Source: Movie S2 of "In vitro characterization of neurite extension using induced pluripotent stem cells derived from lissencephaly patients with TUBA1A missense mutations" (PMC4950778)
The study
The authors make induced pluripotent stem cells (iPSCs) from two lissencephaly patients with TUBA1A mutations and from controls, turn them into neural progenitor cells grown as neurospheres, and compare how these behave during differentiation in culture.

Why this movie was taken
It is part of the basic description of the culture method, using the control human iPSC line 201B7 (no patient mutation). The 201B7-derived progenitors carry EGFP (green) driven by the CAG promoter. They were re-aggregated with cells of the human glial line GDC90, and after 24 h the sphere was plated on Matrigel in differentiation medium. Only the green channel is shown, so the glial cells are not expected to be visible. A companion movie shows the culture without glial cells. Single panel, IncuCyte time-lapse, one image every 4 h, clock printed from day 0, 0:00 to day 13, 20:00. Scale bar 300 µm.

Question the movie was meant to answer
When plated together with glial cells, what do the EGFP-labelled cells do over time, in shape, position and arrangement?

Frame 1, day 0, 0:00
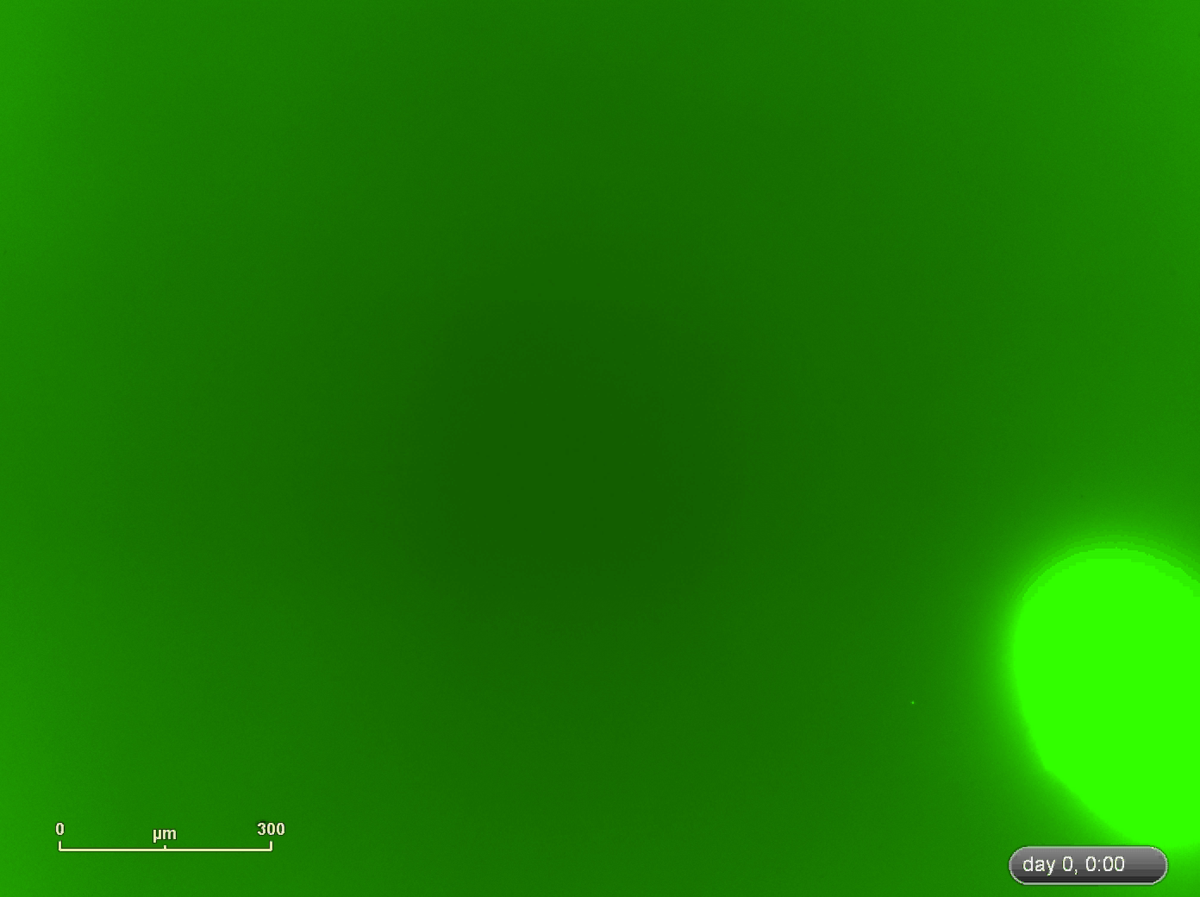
The system is a mixed neurosphere of control human neural progenitors (201B7) and GDC90 glial cells, newly plated on Matrigel in differentiation medium. The CAG promoter drives EGFP broadly in the progenitors and their progeny, so the signal reports lineage and cell shape, not neuronal identity; the glia are invisible here. In comparable cultures, sphere cells grip laminin-rich Matrigel through integrins, and differentiating neurons extend neurites whose growth cones pull on the substrate while microtubules, built from tubulins including TUBA1A, fill and support the shaft. Cell bodies may then move out along the substrate, other neurites or glia. This movie asks how the labelled cells change shape and rearrange when glia share the sphere, setting the normal baseline for the patient lines.

At the start, the progenitors are still held in one compact aggregate, probably by cadherin-based cell-cell adhesion. Its smooth, rounded border spans roughly 430 µm in the visible part, and no neurites or migrating cells are evident on the surrounding Matrigel, so outgrowth has not visibly begun. The signal is saturated, hiding single cells and the mixing with glia, and the glow at the rim could mask very short processes. Whether the sphere has attached firmly cannot be told yet.

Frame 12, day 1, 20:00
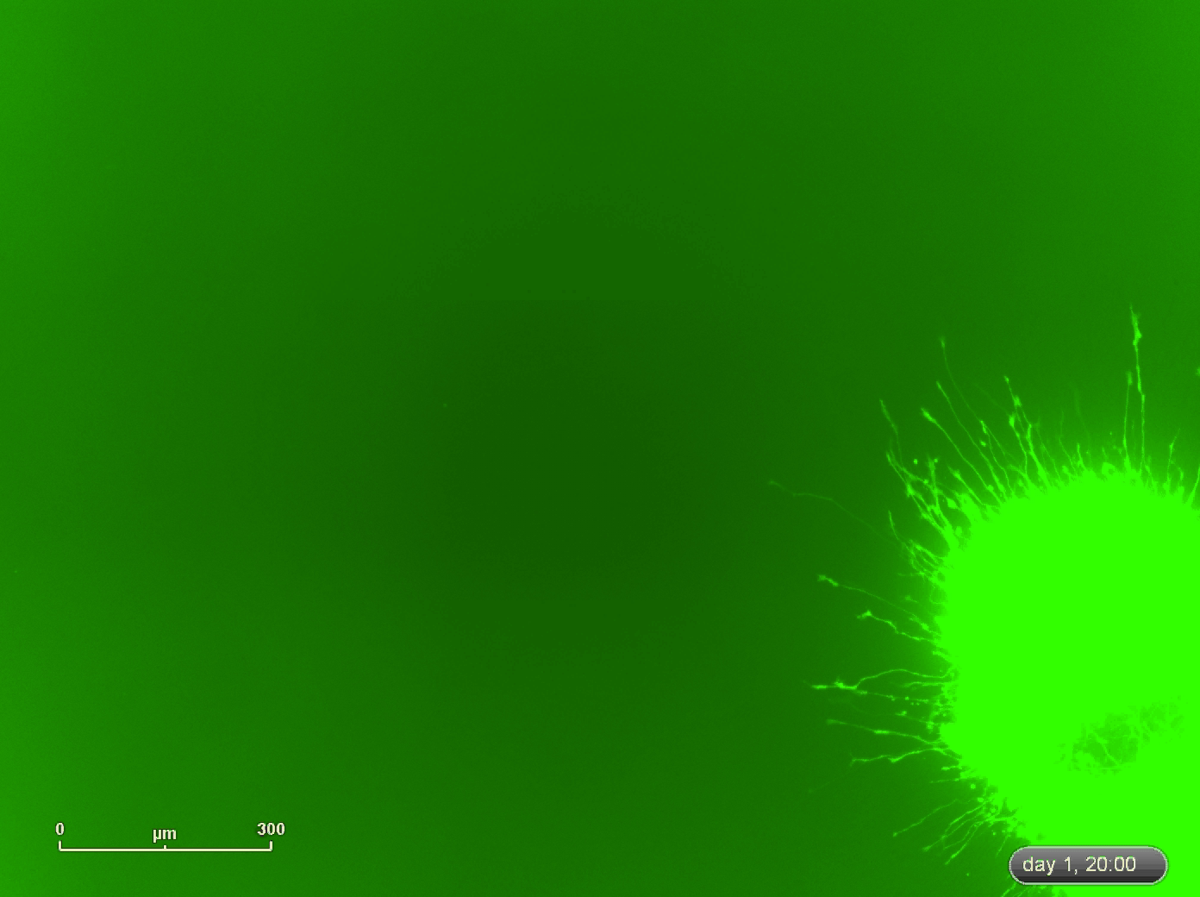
The sphere has attached and its labelled progeny have begun radial outgrowth, which settles the earlier doubt about adhesion. A first process, about 60 µm long, already probes the substrate at 4:00 but has almost withdrawn by 8:00, so early outgrowth is exploratory. Several processes stand clear of the rim by 12:00. They become longer and much more numerous through day 1, most now reaching 100-200 µm, with a few longer. Some end in small expansions that look like growth cones, where actin-based traction on laminin probably pulls while microtubules extend the shaft behind. Their straight, outward course suggests they avoid the crowded sphere and follow open substrate, although unseen glia could also guide them.

The body of the sphere has spread too, its edge advancing about 110 µm, probably as it flattens and cells crawl outward. A dimmer patch inside it, first visible at day 1, 16:00, may mark thinning, local cell loss or unlabelled glia. Bright swellings along some processes could be migrating cell bodies or varicosities, so the outgrowth looks neuronal but is not proven so. A few small rounded bodies lie just off the rim and could be shed or dying cells, but no cell is seen crawling away yet.

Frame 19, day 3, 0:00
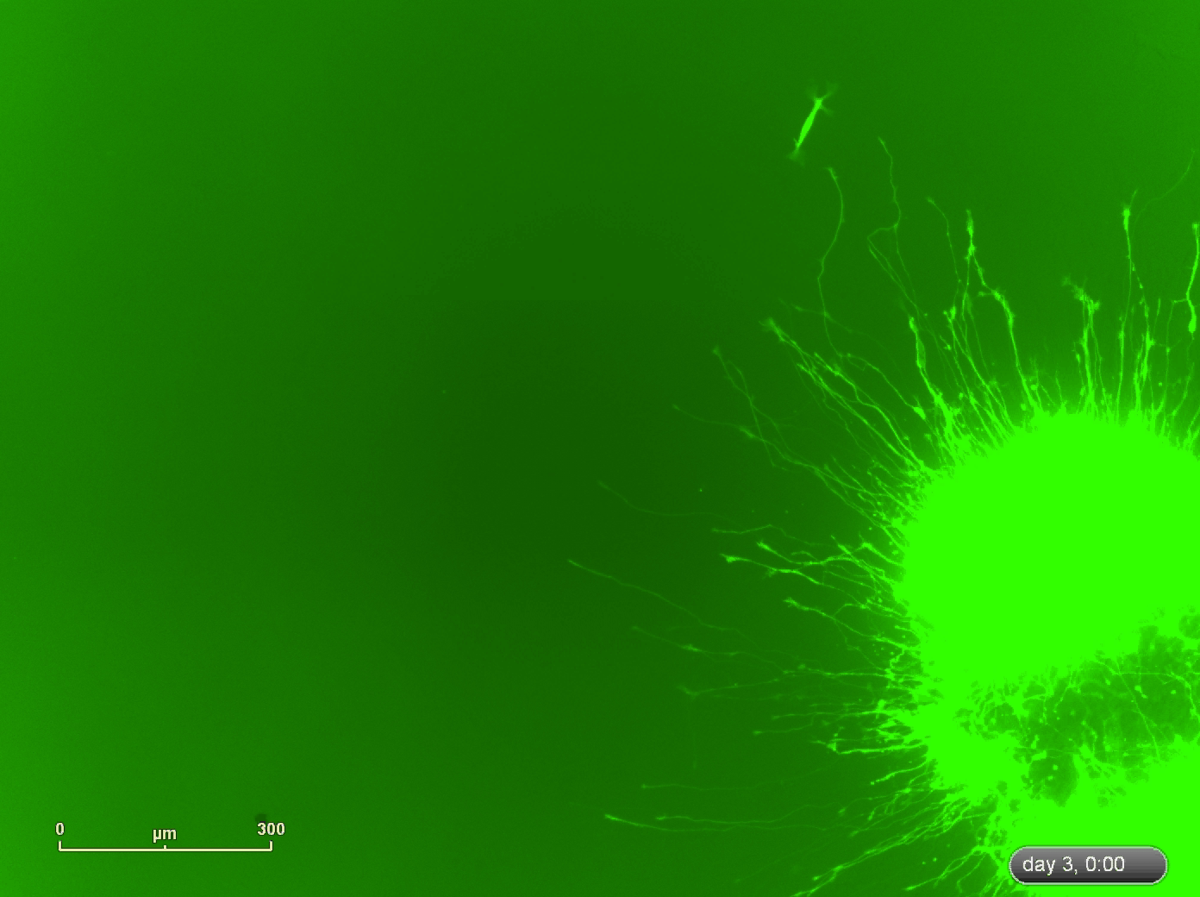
The labelled progeny are now extending neurite-like processes and also releasing a motile cell. The radial halo lengthens and becomes denser, with many processes reaching 200-400 µm and the farthest about 450 µm from the rim. Leading tips gain roughly 10 µm/h net, probably as growth-cone traction and microtubule extension proceed together. Some long processes now bend or run close to neighbours, perhaps by steering along each other or unseen glia.

One cell breaks from the rim early on day 2, the first clear detachment. It changes between branched and spindle forms and travels about 30-50 µm/h, if it is the same cell throughout, then turns partly back by day 3. With no long trailing neurite, it behaves more like a migrating progenitor or glial-like cell than a settled neuron.

The dim patch has widened into a gap crossed by labelled strands, which favours local thinning or separation of the sphere over a fixed cluster of glia, though glia may occupy it. The main mass's outer rim advances another 60-80 µm while its edge on the gap side draws back by about as much, so the mass is moving toward the outgrowth side as well as spreading.

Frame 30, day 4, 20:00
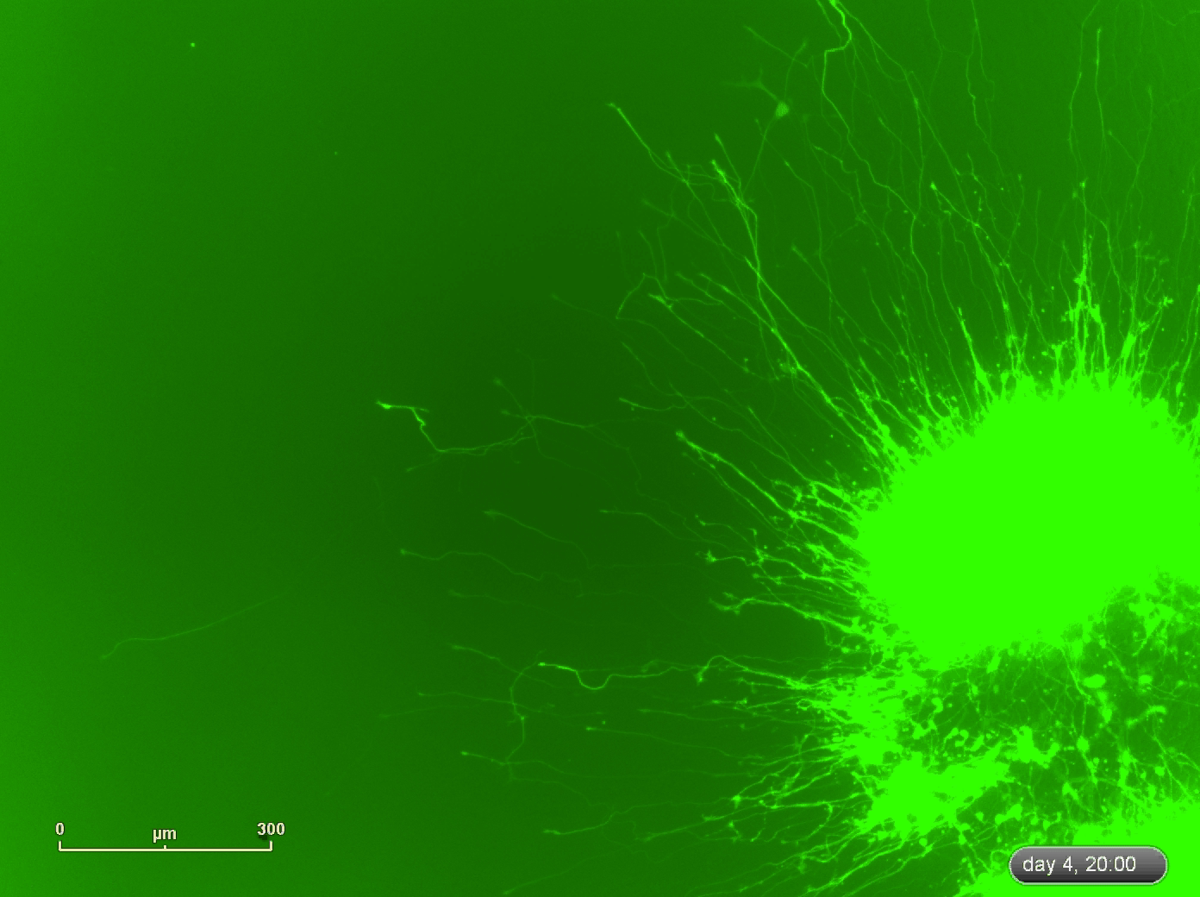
The progenitors' progeny are extending a longer, finer neurite network while the sphere body loosens. Many tips now lie 500-700 µm from the rim or beyond the field. The most conspicuous leading tip gains about 15 µm/h from day 3, 8:00 to 20:00, while a neighbour gains only about 4 µm/h, so growth cones advance individually. On day 4 the leading process swings by 150-270 µm between views, is drawn straight with a sharp corner at 12:00, and is slack and kinked by 20:00. Its end therefore seems loosely held and under changing tension, perhaps towed by unseen motile glia.

A dim neurite, traceable back to the halo at 16:00, has its tip about 1 mm out by 20:00. This gain of about 230 µm in 4 h is too fast for the steady advance seen elsewhere, so towing may contribute here too.

A rounded cell body with a branched process toward the outside and a thin trailing one sits far from the sphere and has moved about 14 µm/h over the last 4 h, which resembles a migrating neuron. Isolated, shape-changing cells also roam the periphery and have left view by the end; large jumps between views make it unsafe to treat them as one individual.

The sphere's outer rim advances about 35-60 µm, while the gap widens and its lower lobe breaks into strands and rounded bodies. Cell dispersal probably contributes, but some rounding could be death.

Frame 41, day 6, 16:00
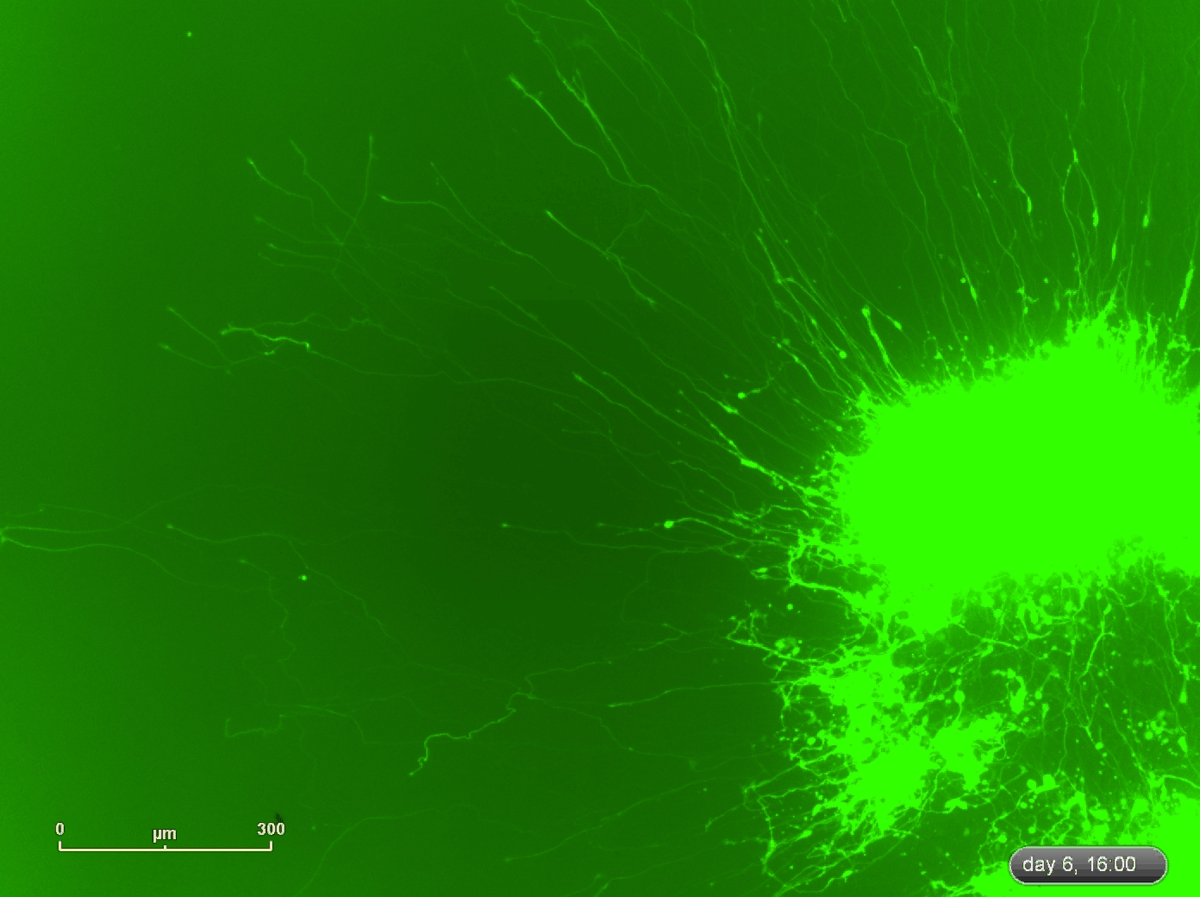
The progenitors' progeny are still extending neurites, which now cross most of the field, while more cell bodies appear to leave the sphere. The dim pioneer neurite comes within about 50 µm of the field edge, some 1.15 mm from the rim, by day 5, 12:00, then turns at a right angle. Its straight, sharp-cornered course again suggests a pull or attachment to something unseen. A brighter pair of tips facing open substrate advances about 10 µm/h until early day 6, then appears to cover the last 220 µm to the edge in about 8 h. Another tip averages nearer 6 µm/h and stalls late, while a third turns and slows, so growth cones keep behaving individually.

Spindle-shaped bodies aligned with the radial neurites become clearer outside the rim from late day 5. In other human neurosphere cultures, neurons migrate along radial glia (PMC8915868), so unseen glia or the neurites could guide them here, but each body could also be moving into its own leading process. Branched and spindle cells also cross the halo on day 5, then disappear from view.

The main mass keeps its area but shifts. Its rim on the outgrowth side advances about 35-65 µm while its gap edge draws back about 70 µm, which suggests traction or cell movement toward the outgrowth rather than net loss. Clumps in the gap thin, exposing a finer mesh of strands and rounded bodies. Dispersal and neurite growth probably remodel this region, though some rounding and beading could be degeneration.

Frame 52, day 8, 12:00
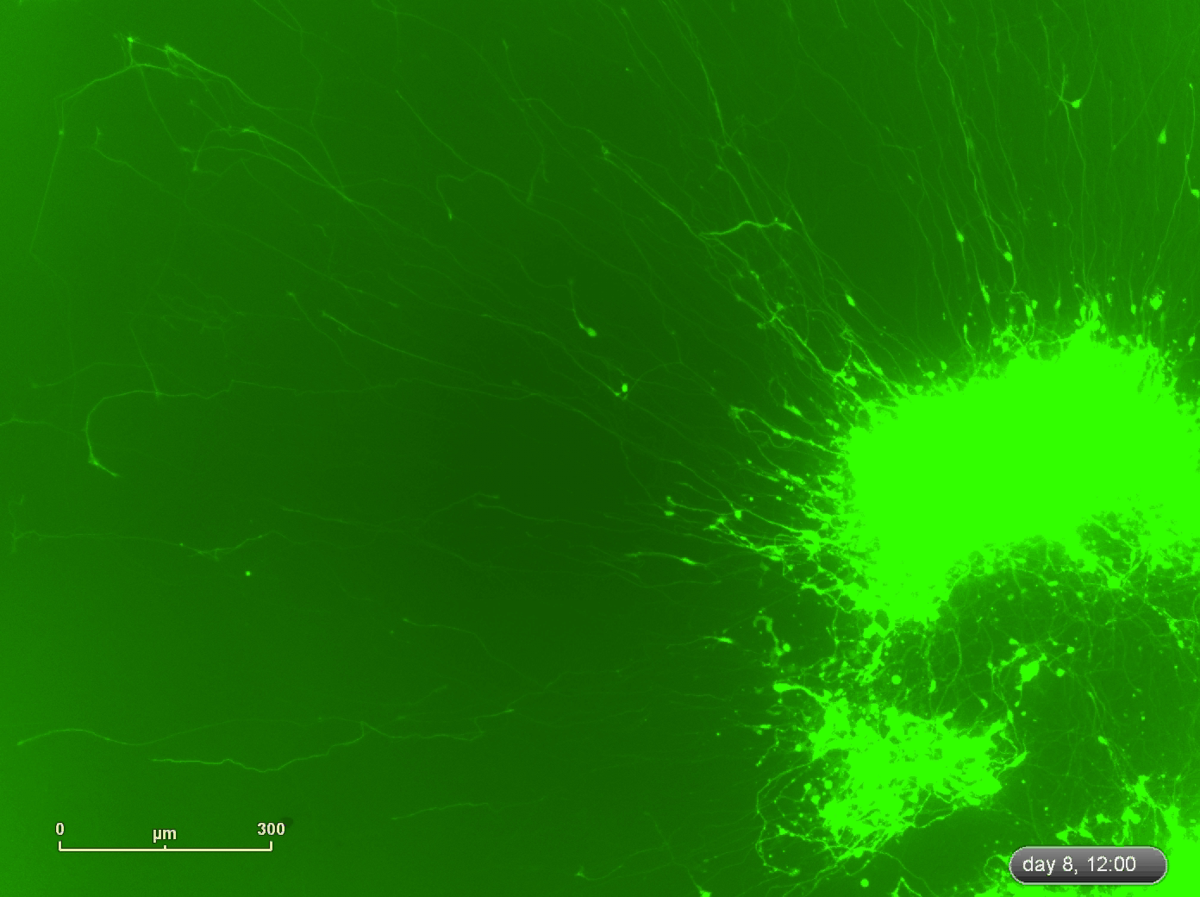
The progenitors' progeny keep extending neurites while the sphere behind them begins to lose material. One tip beyond the lower lobe straightens its course and advances about 10-11 µm/h through day 7, so growth has not slowed with age. Early on day 8 its bright distal stretch falls back by more than 100 µm while a thinner process stays ahead on the same track, then it extends again, so advance and withdrawal alternate. Another distal process now hooks back toward the sphere, and outer shafts cross and run together, suggesting growth cones are responding to contacts, perhaps including unseen glia, rather than simply growing away.

Two cell bodies settle roughly 300-400 µm from the rim. One appears to move about 10 µm/h on day 7 and then nearly stops; the other creeps at 2-3 µm/h. This supports neuron-like migration followed by pausing. A brighter solitary cell shifts between branched and spindle forms, then rounds up before leaving view, again more progenitor- or glia-like.

The main mass's solid area falls by about 15%, almost all from its gap edge, while its outer rim stays put. Within the gap, thick strands and clumps give way to a fine mesh, a few bodies collect into a small clump by day 8, 4:00, and the bridge to the lower lobe thins; the lobe itself keeps most of its core. Dispersal or death probably clears the gap, with adhesion gathering cells only locally.

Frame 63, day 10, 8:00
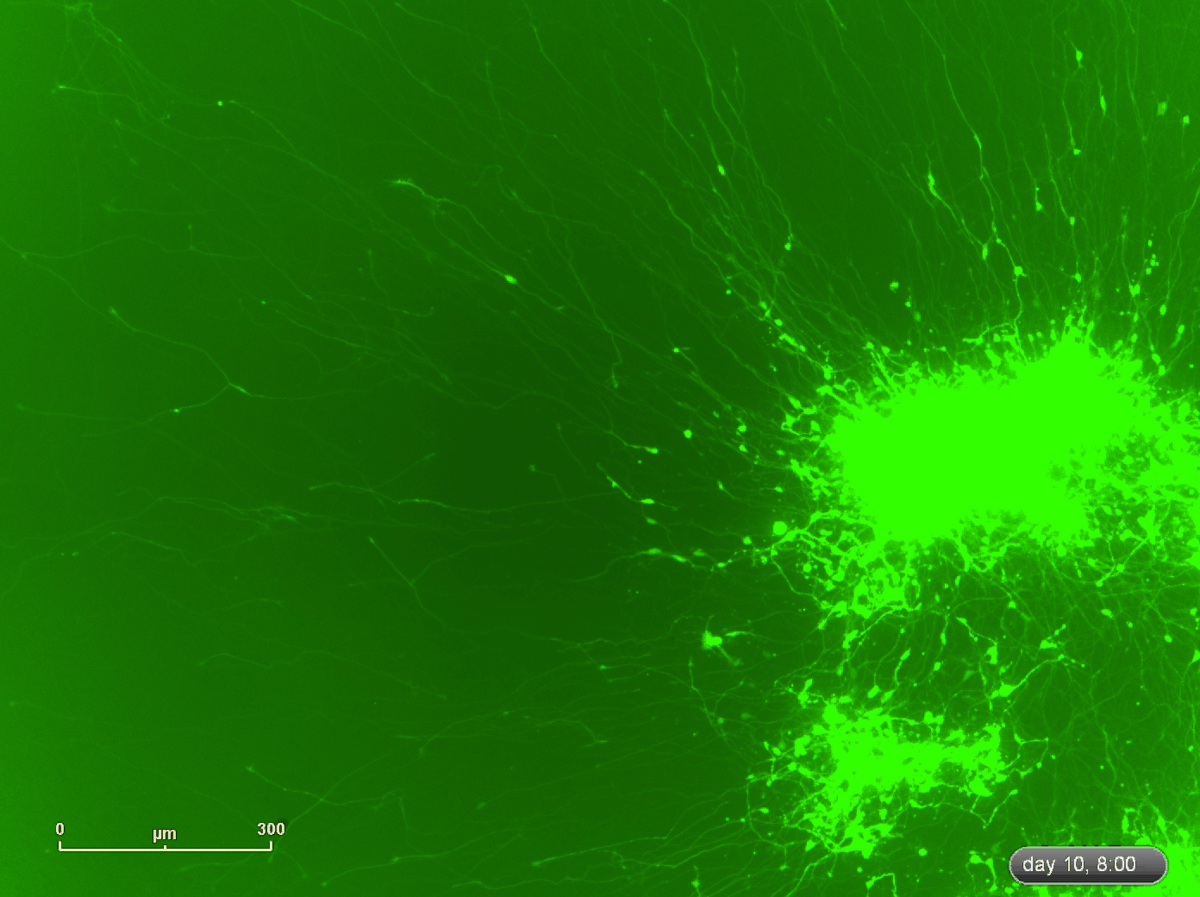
The progenitors' progeny are now dispersing as individual cells from both the main mass and the gap. The main mass loses about a third of its solid area in under two days and the lobe about a fifth. Solid parts of the sphere open into a mesh of rounded bodies and curled processes, most clearly at the tongue above the gap and on the side away from the open substrate. The clump within the gap spreads into a ring of cells on day 9, then into separate, process-bearing bodies bridging mass and lobe. Weakening cell-cell adhesion and migration probably dominate. Some rounded, beaded remnants could still be dying cells.

More bodies lie along the radial neurites, roughly twice as many near the rim as at day 8, 12:00, supporting migration along them or unseen glia. A far-out body, probably one that had paused, moves about 9 µm/h for 8 h, slows to about 3-4 µm/h, then stalls, consistent with stop-and-go neuronal migration. It points outward along a process that may be its own. Beside the gap, an elongated, process-bearing pair of bodies shortens during day 9 and is replaced by a bright branched cell or cluster by day 9, 20:00. Distal neurites still reach the field edge, while the earlier hooked one straightens and leaves view.

